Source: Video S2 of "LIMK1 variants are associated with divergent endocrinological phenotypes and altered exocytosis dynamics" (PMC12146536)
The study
The authors examine two individuals carrying different de novo missense variants in LIMK1, a kinase that phosphorylates cofilin and so regulates actin. They stably express wild-type or variant human LIMK1 in rat insulinoma (INS-1) cells, which release insulin when stimulated, and film exocytosis.

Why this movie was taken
It is the representative close-up for INS-1 cells expressing G511A-LIMK1 (kinase-domain variant). Cells were transfected with NPY-pHluorin, a vesicle cargo tagged with a pH-sensitive GFP that is quenched at acidic pH and fluoresces at higher pH. Imaging is TIRF, one frame every 0.2 s: 15 s in low KRB, then 60 s in high KRB (16.7 mM glucose, 40 mM KCl). Single greyscale panel, presumably the pHluorin signal; clock top left, buffer label top right, scale bar 1 µm. The usable frames run from 30.2 to 75.0 s, all in high KRB.

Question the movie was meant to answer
When, where, how brightly and for how long do NPY-pHluorin signals appear after stimulation in cells expressing this variant?

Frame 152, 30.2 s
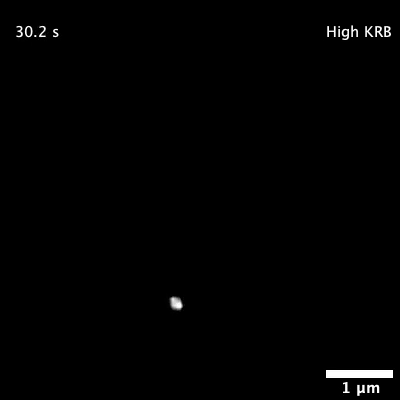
INS-1 cells store insulin in acidic dense-core granules, some of them docked beneath the plasma membrane. Normally, glucose metabolism closes K-ATP channels and depolarises the cell. The 40 mM KCl used here depolarises it directly, so voltage-gated calcium channels open and calcium triggers SNARE-mediated fusion. NPY-pHluorin rides in these granules, dark at their acidic pH, and lights up when a fusion pore lets the lumen neutralise. The signal then fades as cargo escapes or, if the pore recloses, as the granule reacidifies. Cortical actin can both restrain granules and help drive or shape fusion. LIMK1 stabilises filaments by phosphorylating, and so inhibiting, cofilin; the movie probes whether the presumed G511A kinase-domain variant alters the timing, sites or duration of these events.

The patch shows no release in low KRB. About 4.5 s into stimulation, two vesicles 2.5 µm apart light up briefly, one flickering for about 1.2 s and the other for 0.4 s; both fit short fusions, though neither spreads as a cloud. A third place, dark until then, flickers weakly from 28.8 s, and by 30.2 s, about 15 s into stimulation, one compact NPY-pHluorin spot roughly 0.2 µm across shines there. It fits a single granule, or a tight cluster below the resolution limit, whose lumen has just opened to the medium and still holds cargo. A neutral, unfused vesicle drifting into the TIRF field remains possible, and granules that stay acidic would be invisible.

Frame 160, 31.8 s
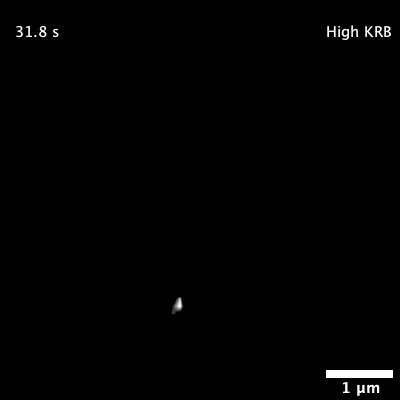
The same vesicle keeps lighting up at one fixed place on the basal membrane over another 1.6 s, so NPY-pHluorin is still held there, at least intermittently in a non-acidic compartment. Restricted pores in β-cells hold NPY for about 0.9 s on average before it escapes (PMC6557626), and a pore that opens wide often gives a brief spreading cloud. No cloud appears here, which weakens the case for rapid full collapse and leaves a narrow pore, slow-dissolving cargo or an unfused neutral vesicle.

The signal shrinks and recovers repeatedly, even within 0.2–0.4 s, without a steady decline; it almost vanishes at 31.2 s and is back 0.2 s later. Lost cargo could not return this way, and vesicle reacidification usually takes seconds, so neither explains the flicker well. Small vesicle movements within the steep TIRF field might, but so could noise around the display cutoff. Repeated pore opening and closing is therefore not established. No second lasting release site appears, and nothing yet ties this persistence to the LIMK1 variant.

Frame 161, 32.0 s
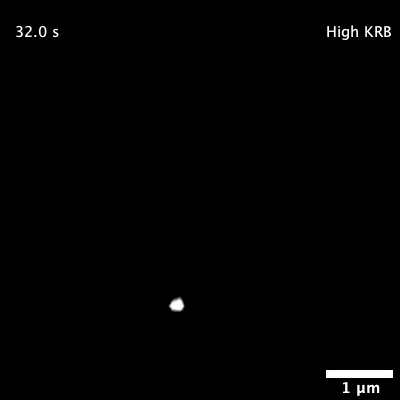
The vesicle still holds its NPY-pHluorin at the same basal site: within one 0.2 s frame its signal rises from a dim, tapered patch to a compact spot about 0.2 µm across that saturates much of the display. It is the strongest signal this vesicle has given, about a third above 30.2 s. A recovery this strong shows that the preceding dimness was not due to permanent cargo loss, and no cloud spreads around the site.

Proton exchange through a fusion pore could brighten pHluorin this fast, so a pore reopening onto a partly acidified lumen is possible. The vesicle could also have moved slightly closer to the membrane in the TIRF field, or a second granule could have fused within the same unresolved spot. One frame that passes the earlier peaks could mark the start of a real gain or just another swing of the flicker, and clipping hides its true size, so this single step does not establish a new fusion event. Whether the brightness holds, decays or drops again should help separate these explanations.

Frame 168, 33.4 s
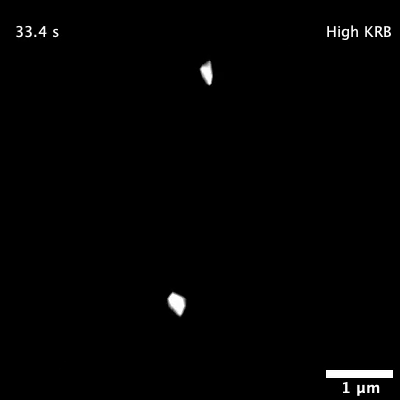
A second vesicle has now probably fused, about 17.5 s into stimulation: NPY-pHluorin appears about 3.5 µm from the first site, where the basal membrane had been dark. That is too far for compound fusion with the first granule. Essentially absent at 32.4 s, the newcomer's signal is clear by 32.6 s, dips at 33.0 s and is nearly full size by 33.2–33.4 s. A pore neutralising an acidic granule would give such a rapid onset. However, there is no spreading cloud, so a neutral vesicle moving into the TIRF field, or a weak site crossing the display threshold, remains possible; clipping could hide an initial flash.

The first vesicle not only holds its cargo but about doubles its displayed signal between 32.0 and 33.4 s, so the brightening at 32.0 s was the start of a sustained gain and not just flicker. At 33.0 s it brightens while the newcomer shrinks, so a shared focus change cannot explain all the variation. Independent vesicle movement, pore changes or noise could. This interval still cannot attribute the retention to the variant.

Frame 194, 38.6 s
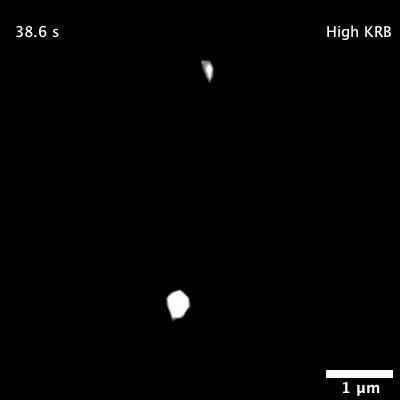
Both NPY-pHluorin sites stay lit and fixed on the basal membrane, so neither vesicle has emptied its cargo or become fully reacidified. The brighter site is the first vesicle, and it keeps gaining signal unevenly: it is smallest around 35.2–35.4 s, jumps by 36.0 s and is largest at 38.6 s, about 0.35 by 0.45 µm. Since the display is clipped, this growth mainly means a brighter spot, not a vesicle swelling.

A pore usually neutralises a granule well within a second, so one opening poorly explains a rise that has now run for more than six seconds. The vesicle may be edging closer to the membrane, or another granule may have fused within the same unresolved spot. Spreading peptide would cover far more membrane and then fade.

The newcomer, by contrast, reached its full signal within about a second of appearing and has fluctuated around that level since. It peaks at 38.2–38.4 s and then drops to a dim, tapered patch at 38.6 s. One frame cannot separate early cargo loss or reacidification from the flicker seen before. The different time courses argue again against a shared focus shift.

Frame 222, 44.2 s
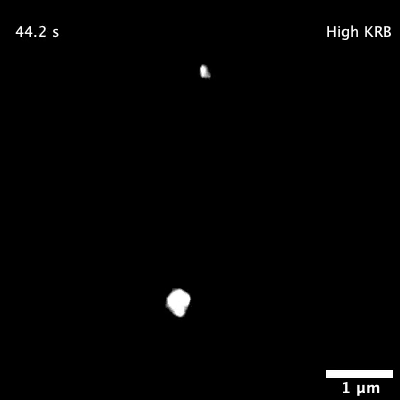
The first vesicle is approaching a plateau: its signal averages about a third more than over the previous five seconds, but the climb has slowed. Its NPY-pHluorin therefore remains in a non-acidic compartment 14 s after it was first clearly lit. Its outline varies from frame to frame. A granule that had resealed would probably begin to reacidify and dim over seconds to tens of seconds. Continued strength therefore suits a pore still open to the medium but too narrow for the cargo to escape, or a vesicle that was never acidic.

The newcomer nearly fades at 39.2 s, is compact and bright again by 39.4 s and saturates at 42.0–43.0 s, so its dimming at 38.6 s was not permanent cargo loss; it is small and dim again at 44.2 s, nearly 12 s after it appeared.

A thin tail on the first vesicle at 43.2 s does not persist and is narrower than light can resolve, so it is not evidence of tubulation or cargo release. No third lasting site appears, about 29 s into stimulation, so detectable release in this small patch stays sparse.

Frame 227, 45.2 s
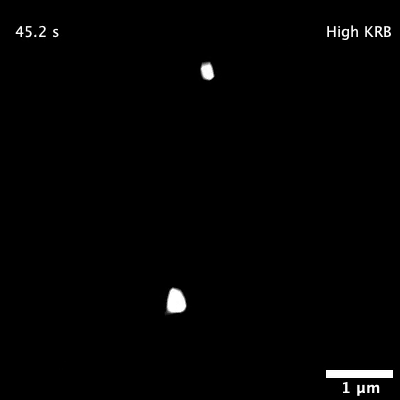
Both vesicles still hold non-acidic NPY-pHluorin at their original sites, about 30 s into stimulation, and neither has discharged its cargo.

The newcomer gives a sharp test of the flicker: it falls to a thin, faint streak at 44.8 s, is clear again by 45.0 s and forms a compact bright spot at 45.2 s. Cargo lost to the medium could not return, and reacidification after pore closure should take seconds, so the vesicle probably kept its peptide throughout. Because this dim site lies near the display cutoff, noise or a slight movement in the TIRF field could make it almost vanish; a real pore closure is not needed.

The first vesicle stays bright through that dip, again arguing against a shared focus shift. Its slightly smaller spot at 45.2 s is within its usual variation, and its changing lobes are too fine and brief to show membrane or actin remodelling. No new fusion site appears.

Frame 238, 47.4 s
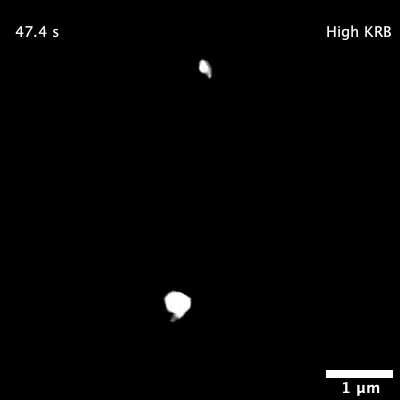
Neither vesicle discharges or reacidifies over these 2.2 s: the first has now held non-acidic NPY-pHluorin for about 17 s and the newcomer for nearly 15 s. The first vesicle's spot is broader at 47.4 s than at 45.2 s, but it was similarly large at 46.4 s and smaller again 0.2 s later, so the change is within its flicker. Its faint tail at 47.4 s is too fine to show cargo escaping. The newcomer stays compact and bright until 46.8 s, then dims as it has before.

Such long retention still suits a narrow pore, or a neutral vesicle held near the membrane. In chromaffin cells, dynamic actin assembly supplies membrane tension that helps fused vesicles merge with the plasma membrane (PMC5013665), so altered LIMK1–cofilin control might favour retention. That is a guess that only the wild-type movie and many events could test. No new fusion site appears.

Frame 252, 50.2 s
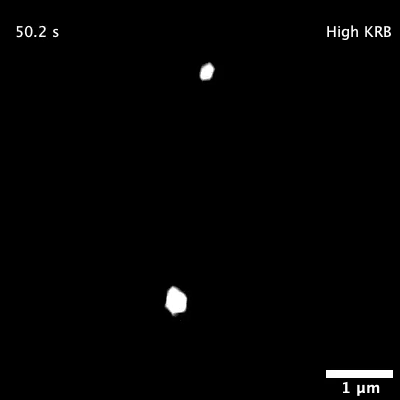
Both vesicles keep their NPY-pHluorin in a non-acidic compartment about 35 s into stimulation: the first has now been lit for at least 20 s and the newcomer for about 17.5 s. The newcomer recovers from its dip by 47.8 s, is smaller around 49.0–49.4 s and is compact and bright at 50.2 s, so that dip too was not cargo loss. The first vesicle's average signal is still slightly higher than before, and its narrower spot at 50.2 s is within its usual variation, so discharge or reacidification is not evident.

Faint signal keeps reappearing on the same side of the first vesicle, the side away from the newcomer, as a tail, a detached speck at 48.4 s and a knob at 49.2 s, all roughly 0.25–0.3 µm from its centre. This recurrence hints at a dim neighbouring vesicle or a small patch of cargo on the membrane, hovering near the display cutoff. Its exact position shifts and it never spreads outward, so noise at the edge of the blurred spot may shape it. No separate fusion site appears.

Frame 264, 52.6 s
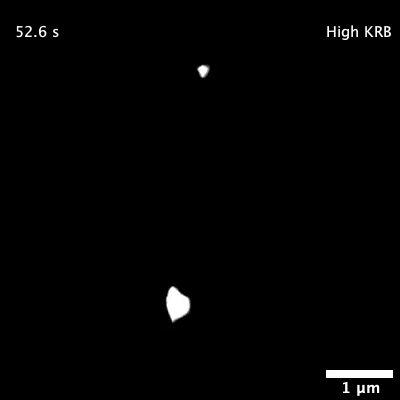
Both vesicles remain at their sites with their NPY-pHluorin non-acidic, about 38 s into stimulation: the first has been lit for at least 22 s and the newcomer for 20 s. Neither shows a lasting discharge or reacidification.

The newcomer drops to a faint patch at 50.6 s, is bright again by 51.0 s and well filled at 51.4 s, so this dip also spared its cargo. It is then smaller in most frames from 51.6 to 52.6 s, and its average signal over the interval is about a fifth below the previous one. That could be the start of slow leakage or pore closure, but it is still brighter than at 50.6 s and within its earlier swings.

The first vesicle's spot is longer at 52.6 s, about 0.5 µm, having been smaller only 0.4 s before. Its point reaches toward the side where faint signal recurred up to 50.2 s, which mildly supports a dim neighbour or membrane-held cargo there; flicker remains equally plausible. No spreading cloud or new fusion site appears.

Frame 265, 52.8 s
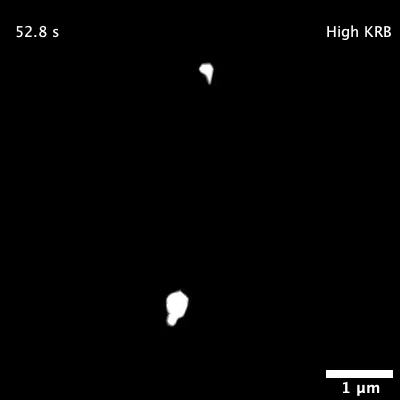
Both vesicles still hold non-acidic NPY-pHluorin at their sites, and nothing in this 0.2 s step shows fusion, discharge or reacidification. The newcomer's signal recovers clearly from its smaller state, which argues against the steady leak or pore closure considered at 52.6 s.

The first vesicle keeps its bright core, while the point at its edge becomes a rounded knob about 0.25 µm from the core's centre. The knob lies almost where that point ended, at the distance noted for the earlier specks. That recurrence again fits a dim neighbouring vesicle or a little cargo held on the membrane. The knob is, however, at the resolution limit, and the newcomer grows a similar tail in the same direction in this same frame, so noise or a slight shared image shift can probably produce such shapes too. Escaping peptide should spread and fade within a few frames, and no such cloud appears, so the knob is not evidence of release.

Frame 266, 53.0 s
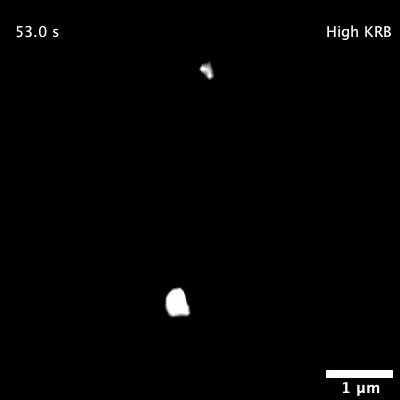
Neither vesicle fuses anew or empties in this 0.2 s: both still hold non-acidic NPY-pHluorin at their sites. The first vesicle's knob is gone, while its core stays saturated at about 0.35 by 0.4 µm. A blunt corner now projects from a different side of the core. A weak neighbouring source, or a little cargo on the membrane, could simply have dropped below the display cutoff; noise at the edge of the blurred spot fits too, so this one frame does not decide between them. There is still no cloud of escaping peptide.

The newcomer dims across most of its spot and barely saturates the display, so its recovery at 52.8 s was weak evidence against a leak. A slow leak or pore closure stays possible, but the vesicle has recovered from deeper dips. Slight movement in the TIRF field or noise fits equally well, and the first vesicle's steady brightness again argues against a shared focus shift.

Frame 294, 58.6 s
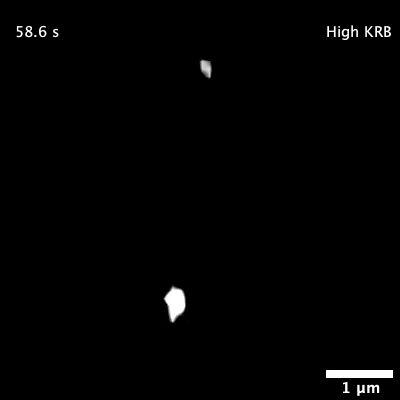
Neither vesicle discharges or fully reacidifies over these 5.6 s, about 44 s into stimulation; the first has held non-acidic NPY-pHluorin for at least 28 s and the newcomer for 26 s. The newcomer answers the question left at 53.0 s: it brightens by 54.0 s and fills a saturated spot by 55.8 s, so that dip was not complete cargo loss or lasting pore closure. It almost vanishes at 56.4 s, is bright at 57.6 s and is uniformly dim at 58.6 s. Beneath this flicker, its average signal is about a quarter lower than around 50 s, so a slow loss may have begun.

The first vesicle stays saturated without shrinking. Its thin tail at 55.8 s is gone by 56.8 s, and a taper points the same way at 58.6 s, each reaching about 0.3 µm from the core's centre. A dim neighbour remains possible, and so does intermittent noise. No spreading cloud or new fusion site appears, so detectable release stays sparse here despite continued depolarising medium.

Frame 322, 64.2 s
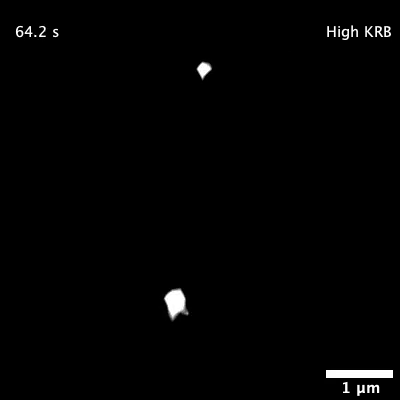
Neither vesicle undergoes complete lasting discharge or reacidification, about 49 s into stimulation: the first has held non-acidic NPY-pHluorin for at least 34 s and the newcomer for nearly 32 s. The newcomer is often dim or small here, sinking at 59.6 s and nearly vanishing at 61.0 s, but it brightens at 61.4 s, dips again and saturates at 64.2 s. That recovery rules out full emptying or a pore that closed for good. Even so, its average signal is almost 30% lower than over the previous interval, so gradual leakage, partial reacidification or movement away from the membrane is plausible beneath the flicker.

The first vesicle stays saturated, and its nearly smooth, rounded outline at 60.4 s suits one compact source. Faint signal then returns on its usual side, splitting into two short prongs by 64.2 s. This recurrence keeps a dim neighbour possible; the changing shape, near the resolution limit, is not evidence for membrane tubules or escaping peptide. No new fusion site appears.

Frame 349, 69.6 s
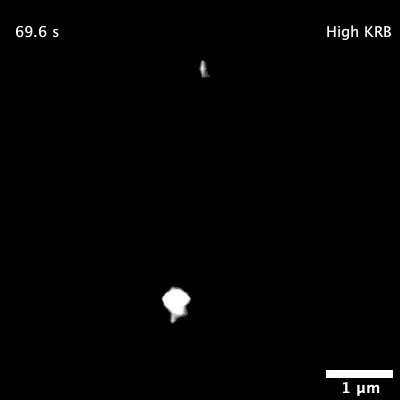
Neither vesicle clearly discharges or fully reacidifies, about 55 s into stimulation: the first has held non-acidic NPY-pHluorin for at least 39 s and the newcomer for 37 s. The newcomer is large and bright at 65.0 s, faint at 66.0 s, well filled again at 67.6 s, almost gone at 69.4 s and a dim streak at 69.6 s. Those recoveries rule out complete cargo loss, and its average is no lower than over the previous interval, but it remains at about half its level near 50 s. Leakage, partial reacidification or drift from the membrane could explain the loss. Bleaching is less likely, because the first vesicle, under the same light, keeps the full size of its outline, which clipping would not hide.

The first vesicle stays saturated and broadens within its usual range. Faint signal on its usual side at 67.8 and 69.6 s is absent at 68.8 s, leaving a dim neighbour or noise possible. No spreading cloud or new fusion site appears.

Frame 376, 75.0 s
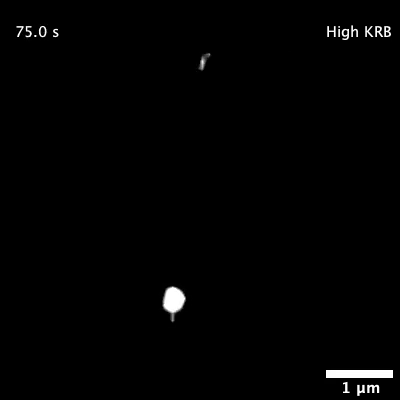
The first vesicle still holds its non-acidic NPY-pHluorin undiminished as the recording ends, 60 s into stimulation and at least 45 s after it was first clearly lit, while the newcomer has faded over its 42 s without disappearing for good. The newcomer brightens to a compact spot at 71.4–71.6 s, nearly vanishes at 72.2 s and again at 74.0 s, recovers at 74.4 s and is dim at 75.0 s. It still holds some cargo, but its average is now about a third of its level around 47–50 s. Slow leakage, partial reacidification or drift from the membrane could do this; a shift of only about 0.05 µm away from the first vesicle shows little lateral movement.

The first vesicle stays saturated; its slightly smaller spot at 75.0 s is within its usual variation. Faint signal recurs about 0.3 µm from its centre on its usual side, which keeps a dim neighbour likely enough to test. No new fusion site appears.

Overall, this patch shows two brief early signals about 4.5–5.5 s into stimulation and two lasting ones that began at about 14–15 s and 17.5 s. The lasting pair suits narrow-pore retention, but unfused neutral vesicles remain possible, and one patch cannot establish a variant effect.

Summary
Depolarised INS-1 cells admit calcium, which drives granule fusion; NPY-pHluorin lights up as the acidic lumen neutralises and fades when cargo escapes or the granule reacidifies. LIMK1 could influence this through cofilin and cortical actin.

The patch shows no release during 15 s in low KRB. About 4.5–5.5 s into stimulation, two vesicles light up briefly, one flickering for 1.2 s and one for 0.4 s. Two lasting signals follow, 3.5 µm apart. The first flickers weakly from 28.8 s, is clear at 30.2 s, brightens over the next 10–15 s and stays saturated to 75.0 s. The newcomer appears abruptly at 32.6 s, reaches full size within about a second, and flickers strongly. From about 50 s its average falls, to roughly a third by the last five seconds. Neither shows a spreading cargo cloud.

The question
For this patch, the movie largely answers when, where and for how long. Four signals appear after stimulation: two brief ones at about 4.5–5.5 s and two lasting ones at about 14–15 s and 17.5 s, the last two persisting at least 45 s and about 42 s, both to the end. Brightness is only ranked, because the display is clipped and its dim background removed. Prolonged retention at narrow pores fits, but unfused neutral vesicles could look similar. In the matched movie that file order makes wild type, new sites last about 15 s, 5 s and under 1 s, the shortest spreading to about 0.75 µm before vanishing; in the presumed A43T movie most signals last under a second. A spreading release is therefore visible with this imaging, and none occurs here. One patch per genotype still cannot establish a G511A effect.

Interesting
1. The first vesicle gained signal over more than ten seconds, whereas the newcomer reached full size within about a second. The first may have approached the membrane, continued neutralising, or been joined by another granule within the same unresolved spot. The gain is clear; its cause is not. Unclipped imaging with a pH-insensitive second tag, plus brief acid washes to test access to the medium, could separate these.

2. The newcomer repeatedly almost vanished and recovered, and also declined slowly, while the first vesicle stayed bright. Rapid recovery argues against complete cargo loss; pore flicker is possible, but noise near the display cutoff is at least as likely. The slow decline is better supported, and since the first vesicle's outline never shrank under the same light, bleaching is an unlikely cause. Slow leakage, partial reacidification or drift from the membrane remain. Raw intensity traces and faster imaging with an extracellular dye could test this.

3. Faint signal recurred about 0.3 µm from the first vesicle, markedly on one side in about a fifth of frames after 40 s and never comparably on the opposite side; the newcomer shows no such bias. Pure noise should not favour one side, so a dim neighbour or membrane-held cargo is plausible, though its shape varies and it lies near the resolution limit. Super-resolution imaging with a granule-membrane marker could test this, and actin labelling with LIMK inhibition could test whether actin holds it there.

